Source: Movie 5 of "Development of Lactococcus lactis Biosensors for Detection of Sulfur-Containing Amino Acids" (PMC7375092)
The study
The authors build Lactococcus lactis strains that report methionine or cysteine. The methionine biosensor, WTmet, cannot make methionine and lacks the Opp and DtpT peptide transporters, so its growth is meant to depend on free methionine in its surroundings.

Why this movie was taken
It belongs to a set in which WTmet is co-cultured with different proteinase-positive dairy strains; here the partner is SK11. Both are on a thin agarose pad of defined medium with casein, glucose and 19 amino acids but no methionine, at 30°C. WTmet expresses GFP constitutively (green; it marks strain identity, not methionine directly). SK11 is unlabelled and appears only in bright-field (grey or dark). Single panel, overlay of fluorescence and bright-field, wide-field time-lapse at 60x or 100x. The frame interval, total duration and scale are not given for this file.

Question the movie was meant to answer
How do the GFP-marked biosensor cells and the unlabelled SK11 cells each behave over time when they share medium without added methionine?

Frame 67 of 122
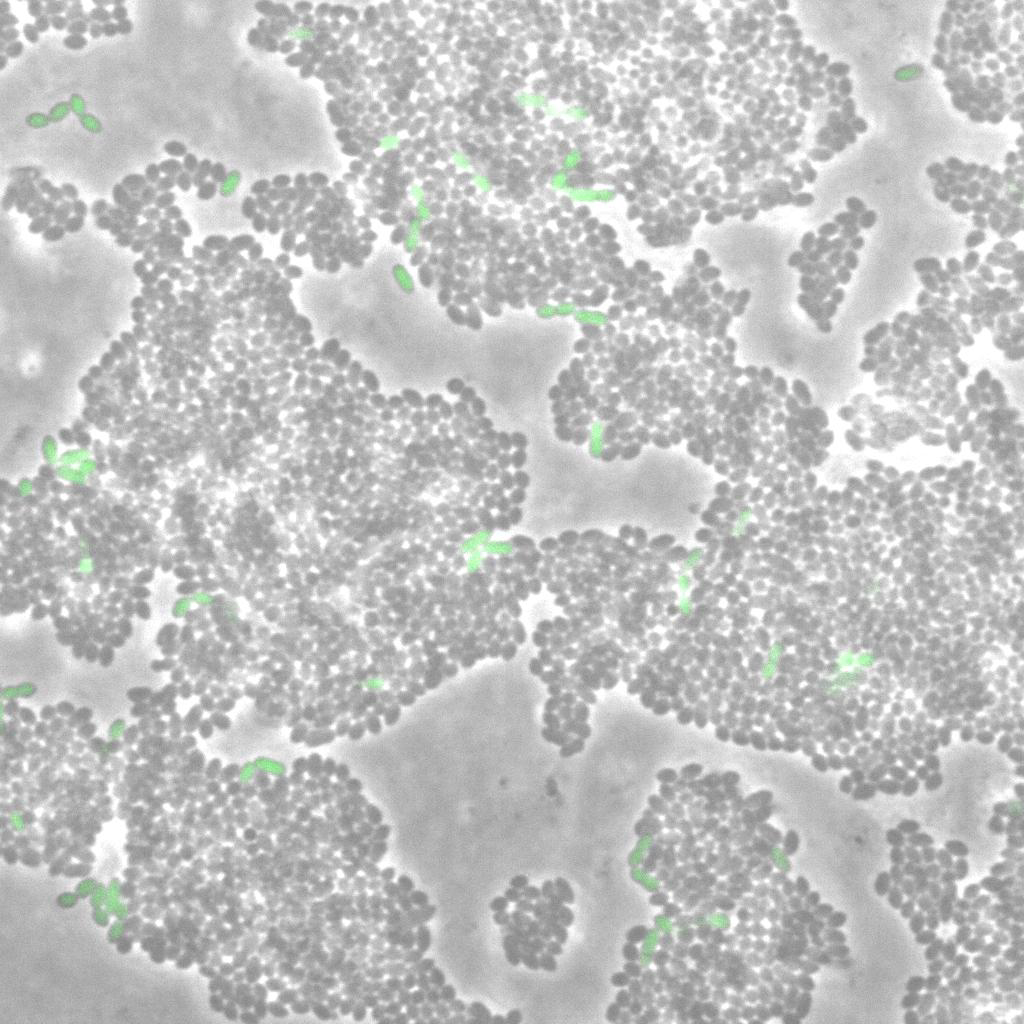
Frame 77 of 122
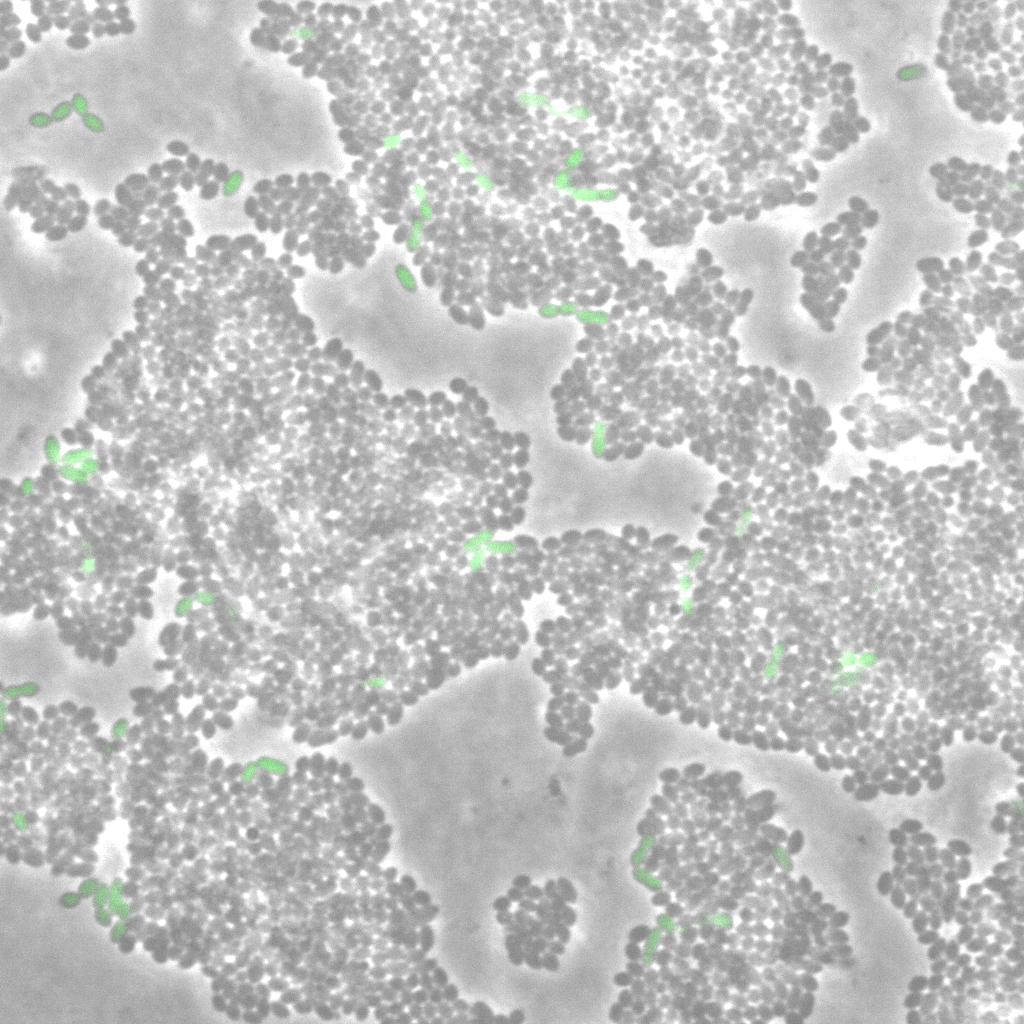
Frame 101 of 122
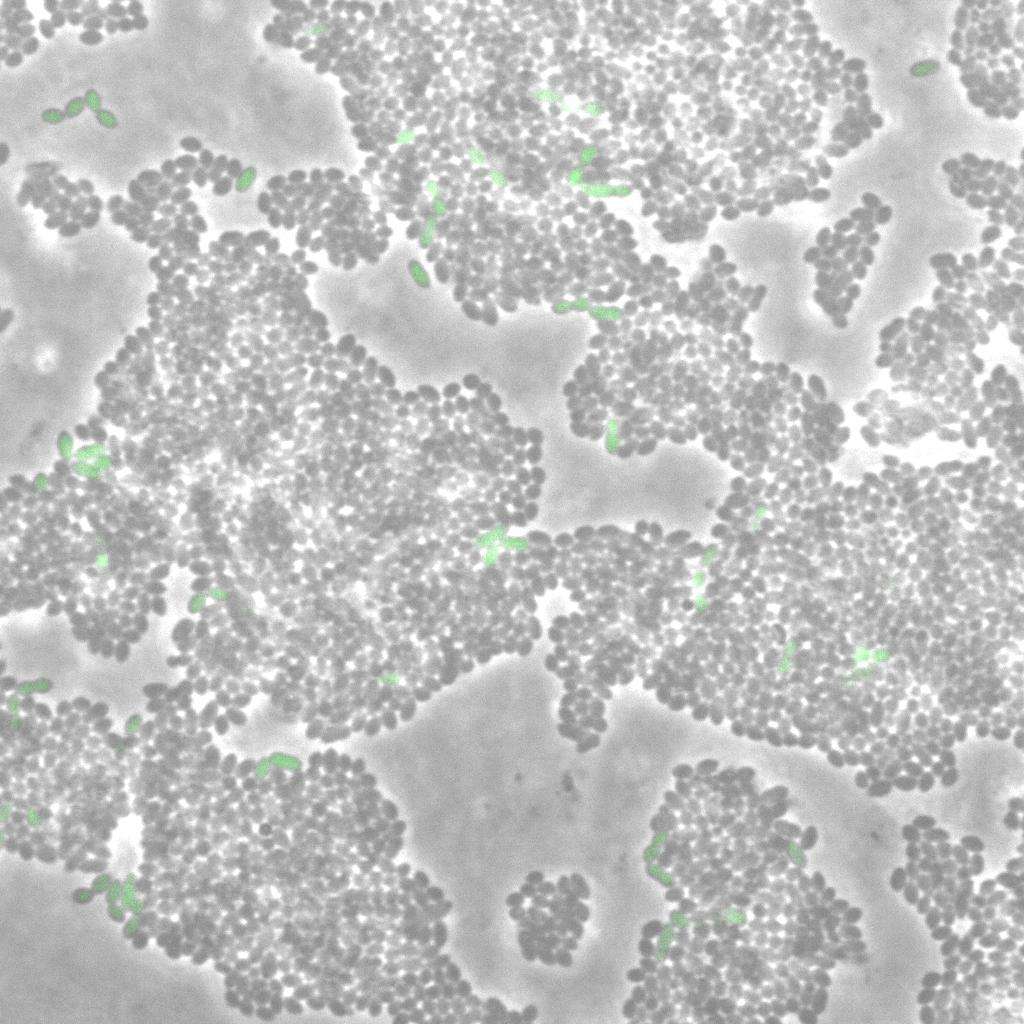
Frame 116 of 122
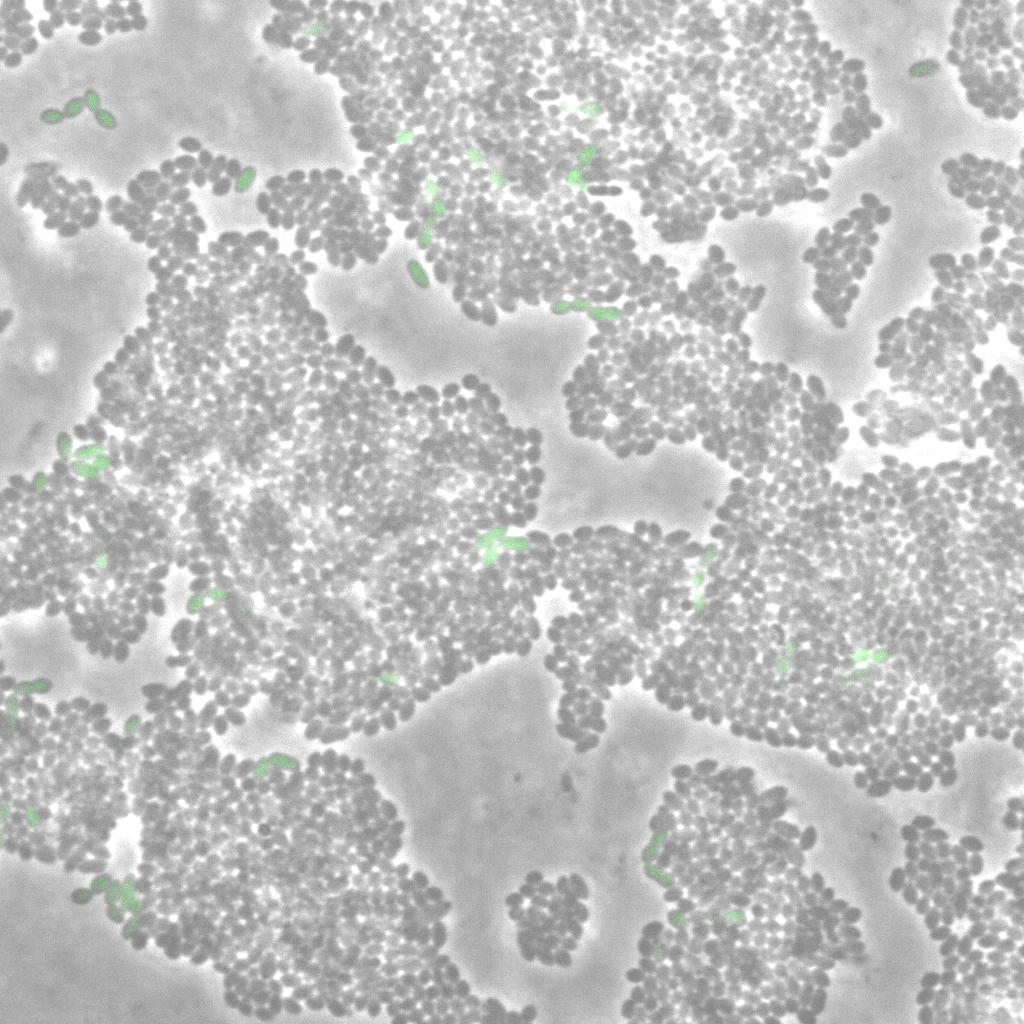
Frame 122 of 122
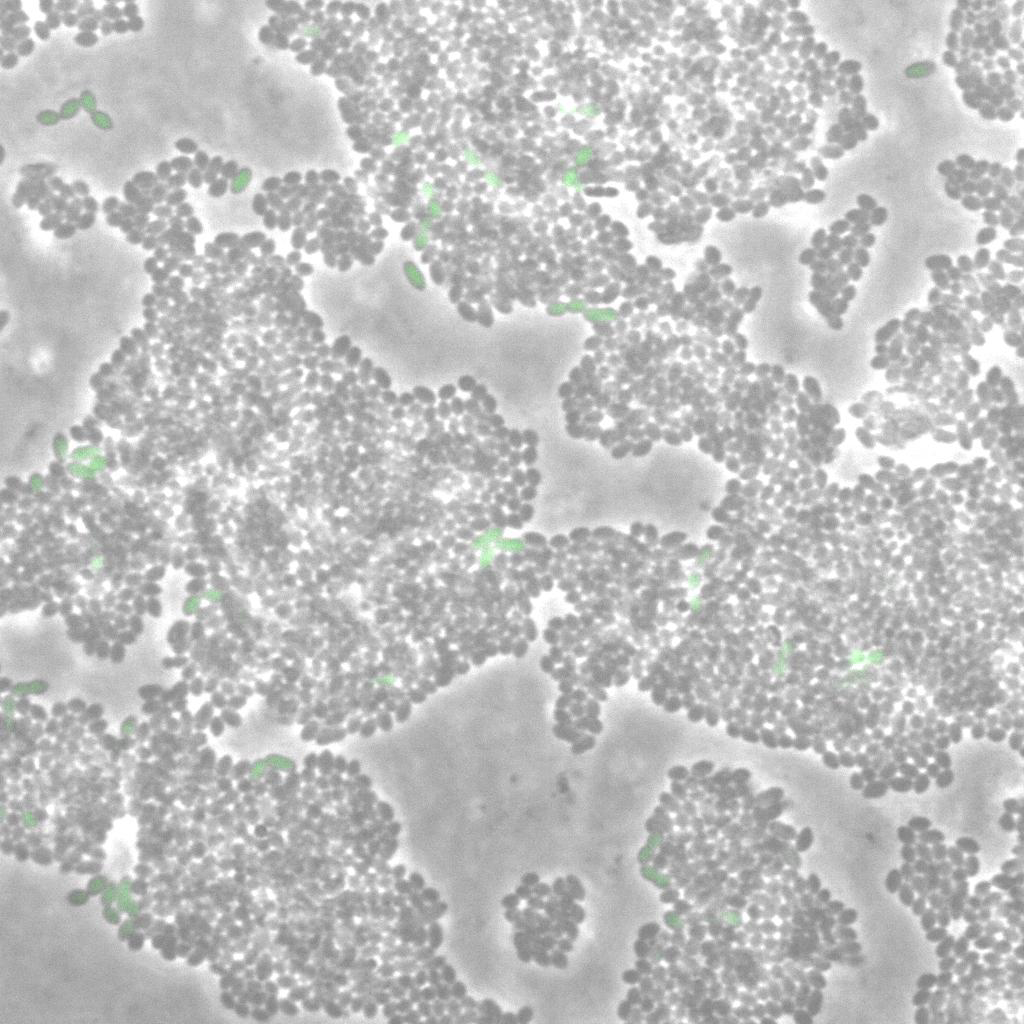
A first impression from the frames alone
Single WTmet cells lose GFP abruptly and persist as narrow dark bodies while neighbours keep theirs. Seen: a rod at the lower side of the upper sheet has GFP at frame 105 and is a dark, narrow body by 108. It stays in place to the end, and the earlier notes count about five losses. The sudden, cell-by-cell timing after long arrest does not fit bleaching. Inference: the membrane may leak while the cytoplasm condenses, or pH control may collapse and acid quench the GFP. The notes report a saturated overlay in most frames between 77 and 101, so heavier excitation and light damage are a rival if exposure really rose then.

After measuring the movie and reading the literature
A few starved sensor bacteria suddenly lose fluorescence
Late in this one movie, eight green sensor cells lost fluorescence within a single frame (six almost completely, two by about half) while neighbours only faded slowly; this looks like ordinary death of single cells, but no death marker was used and the cause is untested.

The tests that would settle mechanism and cause cannot be done on this movie: there is no permeability dye, no acid-resistant fluorescent protein and no unilluminated control. What follows separates what is seen from what is inferred.

WTmet, the methionine-requiring sensor, barely grows beside SK11 and persists as scattered green rods. Eight abrupt GFP losses were found between frames 107 and 116, and one at frame 64. Six of the eight late losses are near-complete; two stop at about half, one after a partial rebound. The rod named by the first reader went from about 39 units to 1.9 between frames 106 and 107, while surviving cells only faded slowly. Bleaching cannot make such steps.

The 'narrow dark body' is seen in only two of the eight, at frames 107 and 114, where the phase image truly darkened. Widths before and after overlap, so narrowing is not established. Another cell vanished and its neighbours moved. Some phase change was detected at five of the six near-complete losses and at neither partial loss.

The saturated overlay at frames 78-100 looks like a display change: bleaching did not accelerate across it, and comparing frames 76 and 101 showed no complete interior loss, though one edge drop is unresolved. Light remains a possible cause, since every GFP image used full xenon power for 0.8 s.

Two of five other movies show abrupt drops: four of four viewed examples in Video_7 and about four of eight in Video_6. The sensor had grown in both. In Video_7 the loss was incomplete in all four and the phase core darkened in only two. Video_9, also arrested, gave one doubtful candidate. Methionine starvation is therefore not required.

Membrane failure with GFP leakage is my preferred, inferred reading for the six near-complete losses. The partial losses fit a pH change at least as well. The cause is unknown.

Late phase changes fall at WTmet sites (about five separate events), yet earlier the bias was the opposite, and other movies gave no clean comparison. I do not claim that SK11 resists death.

Figure 4 stops at 7.5 h, and the passages read do not mention sensor death. The nearest opened paper shows late death of MG1363 cells by propidium iodide. What is left as new is the one-frame timing in eight cells of one movie: a modest case of a known kind.

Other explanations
Mechanisms, exclusive per cell:
1. pH collapse with acid quenching of GFP, membrane not leaking (about 20%). FOR: GFP in L. cremoris reports internal pH (PMC8719527); the 2 partial steps without phase change and the partial recovery fit it. AGAINST: phase change at 5 of 6 near-complete losses. Not tested.
2. Cell displaced or out of focus (about 12% overall, higher at frames 64 and 116 (y433, x617), where neighbours moved). AGAINST at 107 and 114: a sharp body stays in place without GFP.
3. Bleaching, scaling or codec artefact (about 3%). AGAINST: one-cell, one-frame steps while survivors fade smoothly, after the overlay had returned to normal. The compressed overlay does set very weak green to zero, so 'complete' means below display detection.
Causes, compatible with any mechanism:
4. Photodamage (about 35%). FOR: 100% xenon, 0.8 s per GFP image. AGAINST: bleaching did not accelerate; no matching late phase change was seen in SK11. GFP itself could sensitise only labelled cells, so SK11 is not a full control. No unilluminated control.
5. Late acid or energy stress (about 40%), inferred, not measured.
6. Prophage, autolysin or a partner factor (about 10%). No direct evidence.

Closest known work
Nearest: PMC7117943 (opened by keyword). MG1363 and a pepV mutant; dead cells are greyish and propidium-iodide positive, and most MG1363 cells are dead at 45 h in that medium. Same parent species and late death. Left as new: only the single-frame timing of GFP loss in 8 sensor cells of one movie.
PMC8719527 (opened by keyword): stationary L. cremoris MG1363 with GFP, internal pH by flow cytometry. Same reporter logic; no time-lapse loss events in the passages read.
PMC8689514 (opened by keyword): yeast cells shrink as propidium iodide enters, asynchronously, on agarose pads. Similar event, different organism.
PMC6737244 (opened by keyword): peptide-treated Vibrio cholerae shorten on permeabilisation but lose phase contrast, whereas two cells here darken.
PMC7058034 (not opened; abstract only): methionine-transport heterogeneity in L. lactis.

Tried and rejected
Higher exposure in frames 78-100: unsupported, bleaching did not accelerate. Bleaching: cannot give one-frame steps. Detector on frames 5-38: most of 347 detections came from growth and movement, discarded, so no early census. First montage failed on a skipped frame, rerun. Phase-darkening detector elsewhere: 26 regions in Video_7, 18 in Video_9 frames 37-104, 0 in Video_9 frames 105-145, 6 and 1 in Video_6, 8 and 8 in Video_8; not validated, and it had no positive control under the saturated scaling, so the zero in Video_9 and the single region in frames 81-97 of the main movie do not prove absence. Video_11: 51 detections not usable, noisy and fading. Video_6: 18 detections, several mis-scaled next to saturated frames or unconvincing, so no rate given. Lengths of dark bodies discarded.

